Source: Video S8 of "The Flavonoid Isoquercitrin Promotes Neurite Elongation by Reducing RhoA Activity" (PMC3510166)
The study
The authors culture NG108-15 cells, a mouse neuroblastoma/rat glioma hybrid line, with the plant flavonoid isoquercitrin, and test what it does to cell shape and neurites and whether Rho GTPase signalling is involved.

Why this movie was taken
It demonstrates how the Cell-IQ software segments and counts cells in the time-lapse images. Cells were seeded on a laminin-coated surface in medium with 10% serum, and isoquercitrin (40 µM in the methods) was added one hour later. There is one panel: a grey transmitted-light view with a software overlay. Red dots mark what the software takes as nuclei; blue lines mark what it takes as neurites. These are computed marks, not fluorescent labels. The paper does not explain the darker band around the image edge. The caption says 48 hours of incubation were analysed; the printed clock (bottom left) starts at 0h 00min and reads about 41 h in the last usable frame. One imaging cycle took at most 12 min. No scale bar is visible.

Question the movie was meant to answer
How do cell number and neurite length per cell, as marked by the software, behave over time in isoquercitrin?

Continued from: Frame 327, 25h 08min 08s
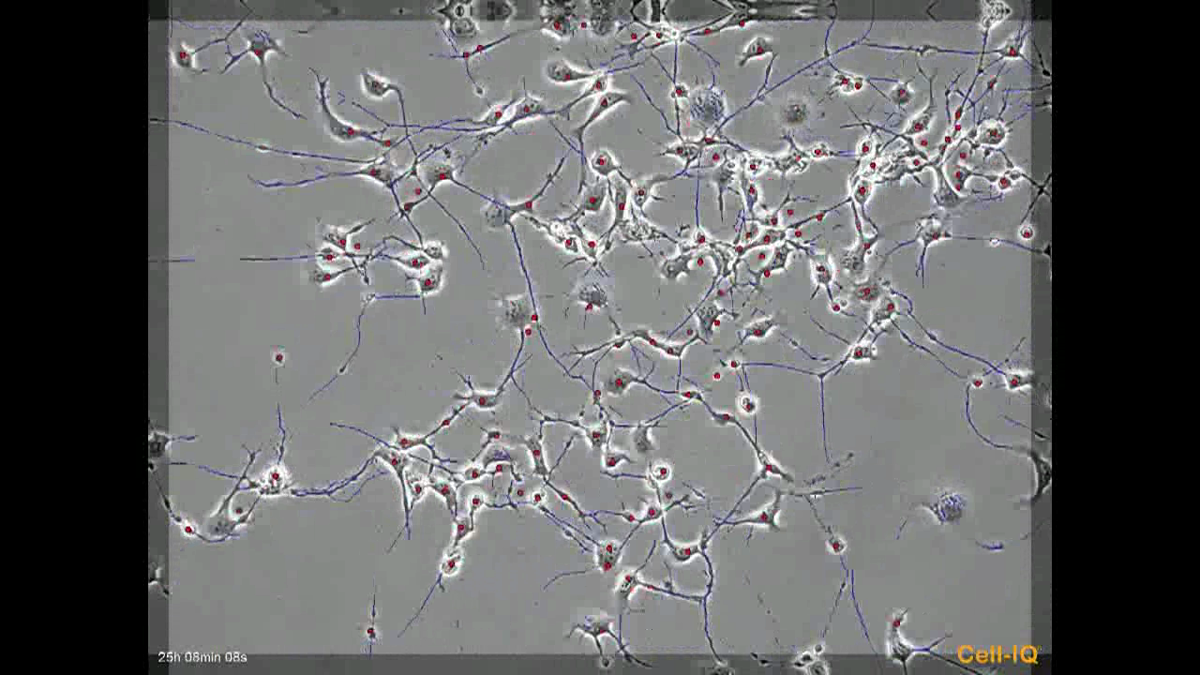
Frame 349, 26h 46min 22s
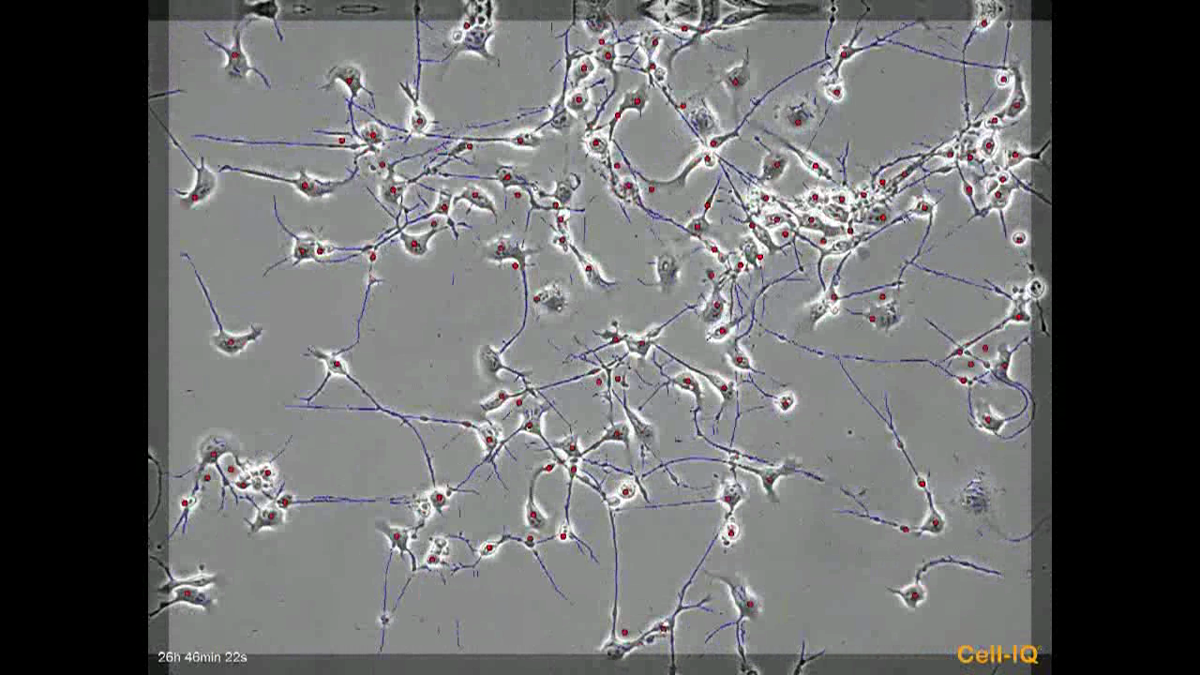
The cells are condensing one part of the network while stretching another. In the right-hand network, separate rows draw together by about 26 h, then the bodies and their fibres align into a dense diagonal cable, probably because actomyosin tension outweighs grip on laminin where neighbours adhere. Individual nuclei and neurites are hard to separate there, so measured length per cell becomes less reliable.

Below it, a cell on the forked fibre crawls steadily away from the network from about 25.4 h. It first pulls its attachments into a V and ends with a long trailing process, while the cross-fibre persists, so towing continues without network collapse. On the left, an elongated cell climbs toward a hanging fibre and by 26.8 h joins it, bridging two groups: existing processes are reused, perhaps as tracks.

Two round bodies touch in the lower centre at about 26 h, then separate; cells were already converging there, so division is unproven. The marked isolated remnant is no longer visible, and the right-hand round cell is still single.

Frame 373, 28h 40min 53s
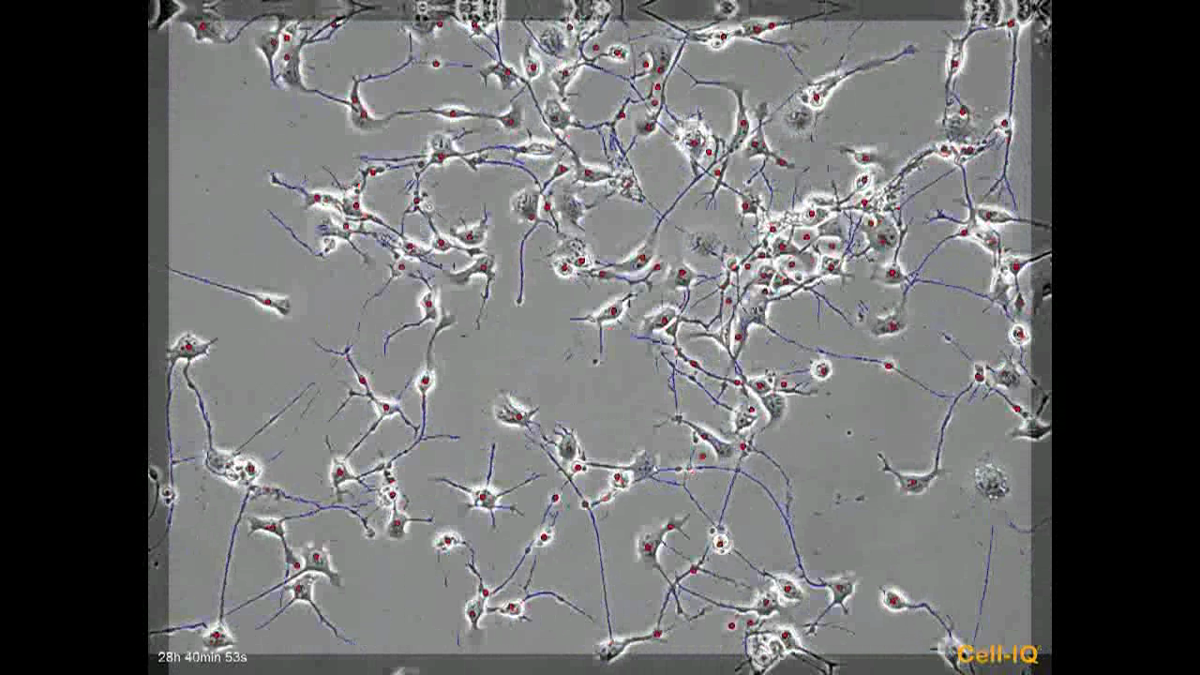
The cells now reverse part of the condensation: by 27.6 h the lower end of the dense diagonal cable opens around a gap, then spreads into a mesh of bodies, while its upper end thins toward a fibre bridge. Probably weak cell–cell adhesion lets crawling cells slip past each other under sustained actomyosin tension.

Towing continues. Along the left edge, a cell climbs steadily out of the lower-left group, drawing long processes behind it, and another leaves the lower-right group with a trailing process. Central cells disperse by about 28.1 h, leaving a fibre hanging from the upper group with a free end. The former V-shaped tether is gone by 27.3 h.

Near the upper left, a cell rounds by 27 h and appears as two touching round bodies by 27.6 h, with no round pair at 28.1 h: a probable division. The right-hand round cell is met by neighbours around 28.1 h and can no longer be distinguished, so its fate stays unknown. A swelling sliding slowly along the cross-fibre acquires a nuclear mark, again weakening the count.

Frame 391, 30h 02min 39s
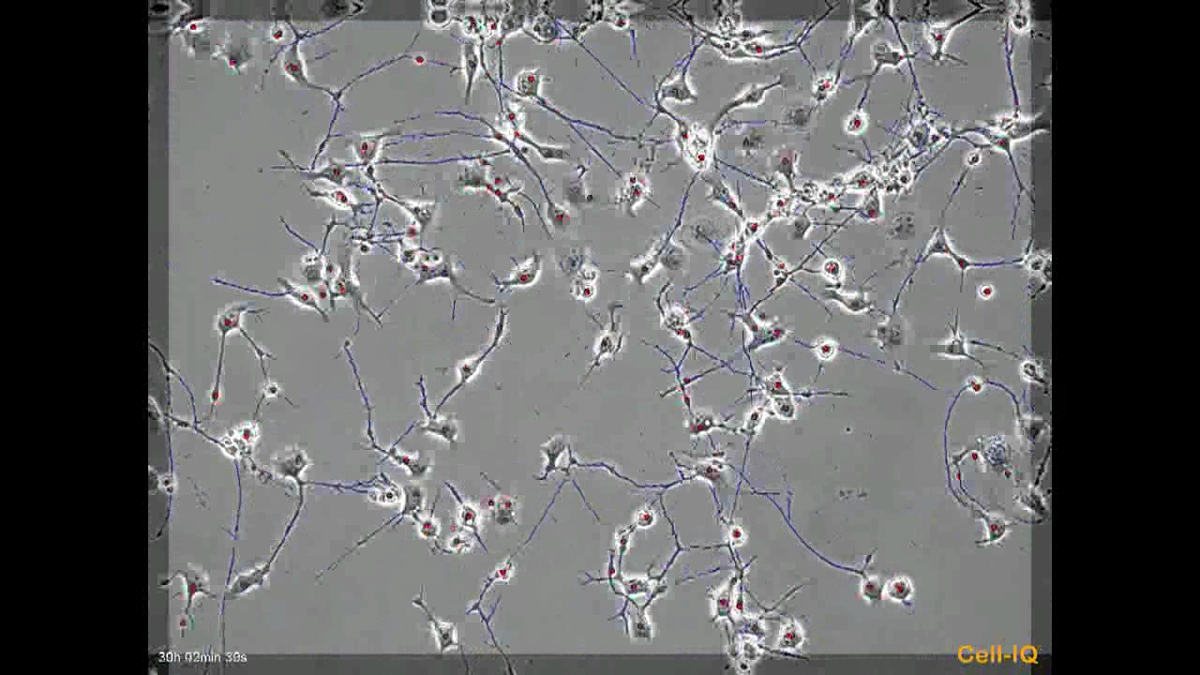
The cells reverse the opening again: bodies gather along the upper edge of the right-hand mesh and occupy the former fibre bridge, while the lower rows loosen into separate cells and fibres. The bridge probably served as an adhesive track for crawling, with actomyosin drawing neighbours together.

The swelling on the cross-fibre slides steadily toward a round cell that itself moves onto the fibre by about 29.0 h; they touch by about 29.2 h and soon cannot be told apart. The fibre continues past the round cell to another body, so this is a meeting on a shared process, not a clear return of a varicosity to its own soma. A varicosity moved by transport or membrane tension and a small cell joining its neighbour both fit; in the first case its nuclear mark was a false count. Nuclear marks now stand at about 155, the highest so far.

On the left, a cell crawls toward the left-centre group trailing its long process, whose far end has left the field edge by 30 h, so rear adhesion eventually releases. In the lower right, two cells converge into a round pair without dividing. The broad speckled cell regains nuclear and neurite marks, again blurring length per cell.

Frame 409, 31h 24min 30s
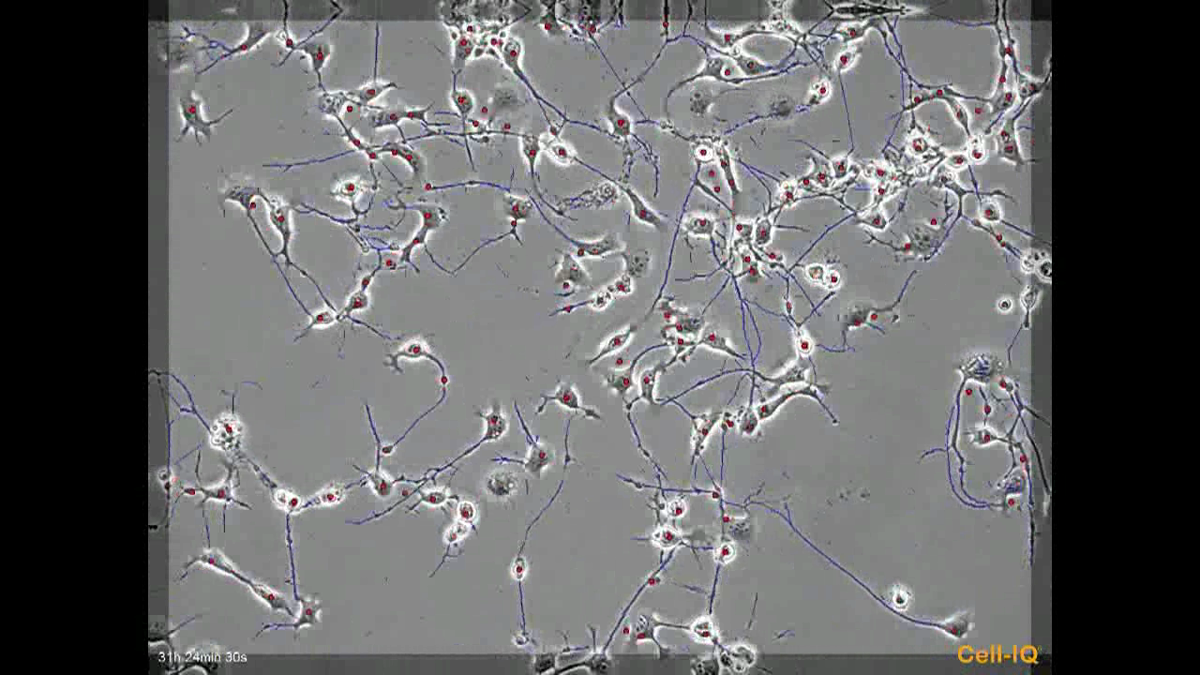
The cells combine division with towing and breakage of neurites. In the lower-left group, a round cell sits beside a tethered spindle-shaped neighbour by 30.3 h, becomes two touching round bodies at about 30.9 h, then re-spreads by 31.4 h into two spindles joined by a thin process, perhaps a persisting midbody bridge or a new neurite. This is among the clearest divisions here. The mother's shape before rounding cannot be traced, because the spindle seen at her place at 30.0 h is apparently the tethered neighbour, but the newborn cells polarise within about half an hour. Below the right-hand network, by contrast, a crawling cell meets a round one and both form a similar pair, so round pairs alone remain ambiguous.

The lower-right pair separates: one cell crawls outward, and the long fibre behind it lengthens while its other end stays anchored. Another cell climbs into the right-hand network, stretching its link to a flat cell below; by 31.4 h only a free-ended process remains on the flat cell. Probably actomyosin traction first extends such links, then exceeds their adhesion or strength. The dense row of bodies meanwhile loosens again.

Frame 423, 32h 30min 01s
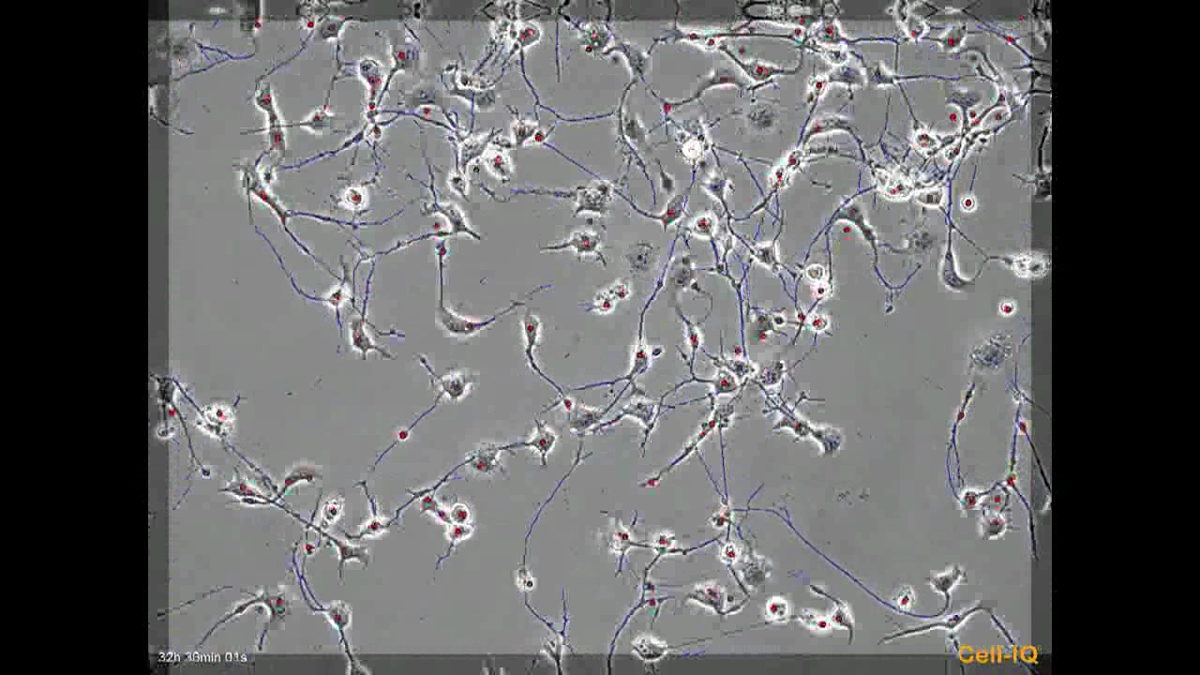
The cells first tighten the right-hand row of bodies, then pull it open. It is compact until about 32 h, but by 32.2 h its left part parts into arched, elongated cells while bodies stay clumped on its right. From that clump one cell descends by 32.5 h on a straight process still joined to the network, another towed neurite; a second process still ties it to a rounded group at the field edge.

The flat cell below the row climbs toward it, but a bend in its process stays pinned, drawing the shaft into a V. Probably a mid-shaft adhesion to laminin resists actomyosin pull, so anchorage is not confined to tips. In the left-centre, a cell instead moves down along its own curved process, which shortens and straightens, suggesting tension-driven retraction.

The round pair below the network is still round after an hour, unlike the re-spreading daughters, which favours contact over division. The nuclear mark of the towed, descending cell lies on its neck rather than its body, and a swelling on the straightened process also carries one, so marks do not map simply onto nuclei.

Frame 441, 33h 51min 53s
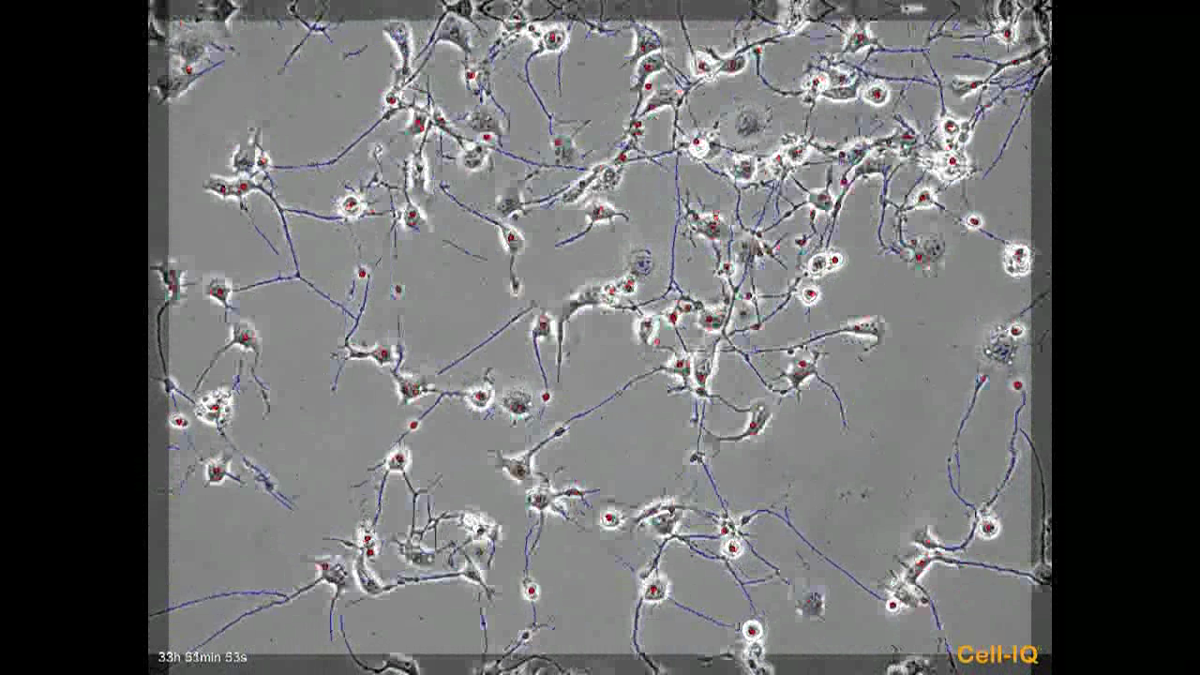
The cells tighten the right-hand row again: by about 33.6 h bodies fill most of it. The flat cell has climbed into it, while its pinned bend slips upward and becomes a hanging, forked process, so mid-shaft adhesion to laminin probably yields gradually under actomyosin tension. The towed descending cell apparently turns left near that bend by 32.8 h, then climbs back to the row by 33.9 h; leaving the network is reversible.

Outside the row, traction still draws processes out. In the left-centre a cell crawls steadily left from about 33 h, pulling the existing fibre into a Y, which suggests its trailing process adheres to the shaft. Another leaves the central group rightward on a long process.

Other links fail. The long lower-left fibre parts between 33.3 and 33.6 h, leaving a free end, and a hanging left-centre fibre thins to beads, one swelling still scored as a nucleus. The round pair below the network has still not re-spread, further weakening division.

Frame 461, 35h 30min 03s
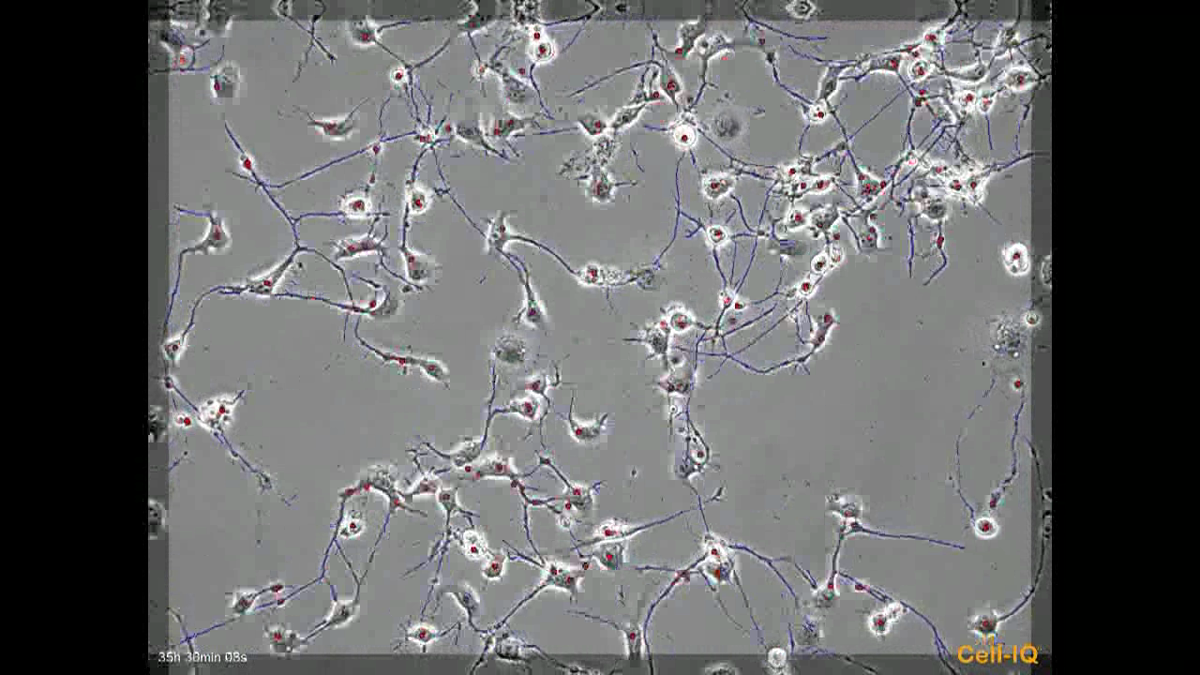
The cells are shifting the network downward as old links to the centre fail. By 34.1 h the long link between the central cable and the cells below has let go, and its shortened process ends freely; a straight left-centre fibre also loses its far contact, then looks short and wavy by 34.4 h, as expected when tension is released.

Left-centre cells meanwhile crawl downward and gather into a row with lower cells, mostly after 34.7 h. They contact a process hanging from the centre by 34.7 h, making a new bridge that stretches until 35.2 h and is parted by 35.5 h, its lower part still with the row. Probably actomyosin traction exceeds its adhesion or strength. Other bodies descend from the central cable along an existing fibre, probably used as a track, while the right-hand row opens again.

In the lower-left group, one round body appears as two touching bodies by 35.2 h, a possible division, though crowding allows an arrival. The round pair below the network still has not re-spread.

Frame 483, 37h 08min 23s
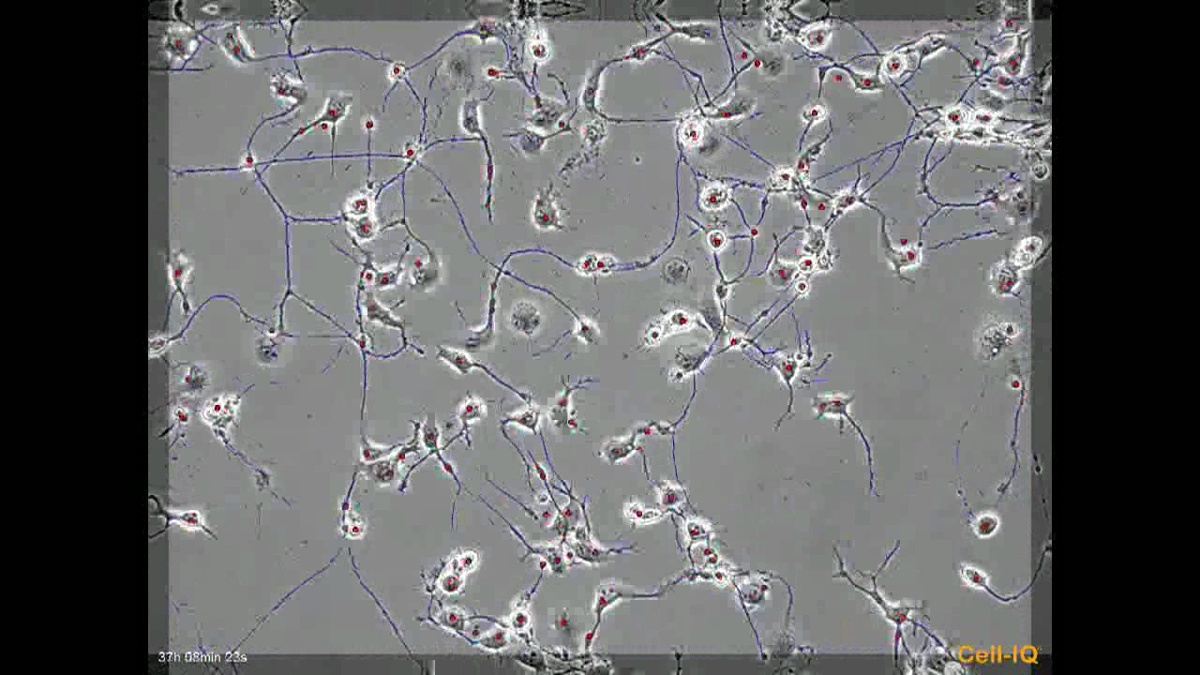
The cells condense one end of the network while its inner part spreads outward. In the right-hand network, the outer bodies draw upward into an arch by 36.0 h, then pack into a dense cable at the field edge by 37.1 h, probably because actomyosin tension and cell–cell adhesion outweigh grip on laminin. The inner bodies spread apart; one cell crawls down and outward, reaching open ground by 36.6 h on a long curved process, another towed neurite.

Traction also frees cells. The lower-right cell loses its link to its neighbour by 36.0 h and climbs steadily, its process trailing with a free end. The lower-left cells depart, leaving two long body-less fibres below the remaining cell. Meanwhile a new vertical bridge joins the left-centre to the lower-left group by 36.6 h, perhaps drawn by a descending cell. The lower central row rearranges upward along an existing fibre by 37.1 h, consistent with use as a track.

In the upper centre, cells draw away by 36.0 h from a granular, speckled body and trail that stay fixed on the laminin. This is probably a degenerating cell or its debris, and a nuclear mark appears beside it by 36.6 h.

In the lower-left group, a round pair, probably the one seen earlier, has not re-spread, weakening division.

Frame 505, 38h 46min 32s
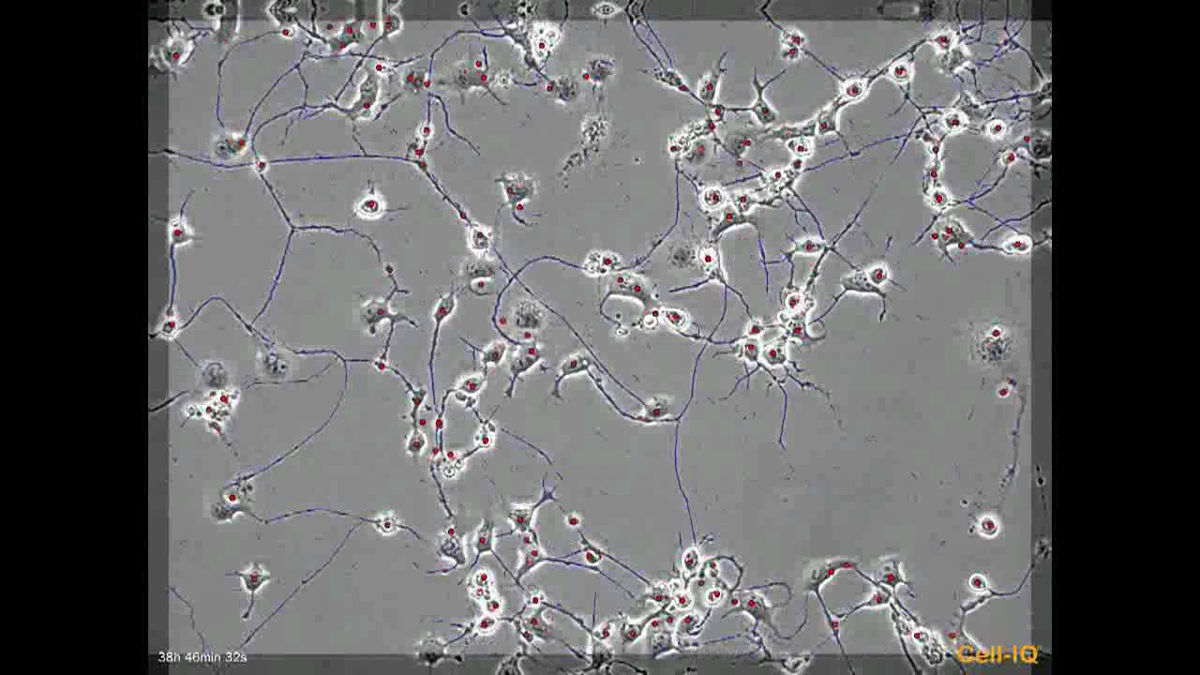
The cells part the bridge between the left-centre and lower groups while drawing new fibres out elsewhere. Several links stretch as the lower bodies move away by 37.9 h, leaving one long, thin strand that persists to about 38.2 h; by 38.5 h it is a shorter, free-ended process on a rounded cell. Probably actomyosin traction exceeded adhesion or shaft strength, followed by retraction.

Towing is clear in the centre: from about 37.4 h a cell crawls steadily downward, lengthening its process behind it, until it reaches the lower fibre. On the left, a cell crawling away by 37.9 h apparently drags the recent vertical bridge into a curve. One of the two body-less fibres nearby is gone; the other persists.

The right-hand cells gather into a column by about 38.2 h, which then separates into a diagonal row and a lower clump, while the dense edge cable loosens. Condensation remains reversible, consistent with weak cell–cell adhesion, and crowding still limits the count there.

Elsewhere the culture is slowing: roughly one in seven cell-bearing patches now looks unchanged between successive images about 16 min apart, against about one in forty at 20–27 h. Long fibres, some round cells and the granular residue hold their places.

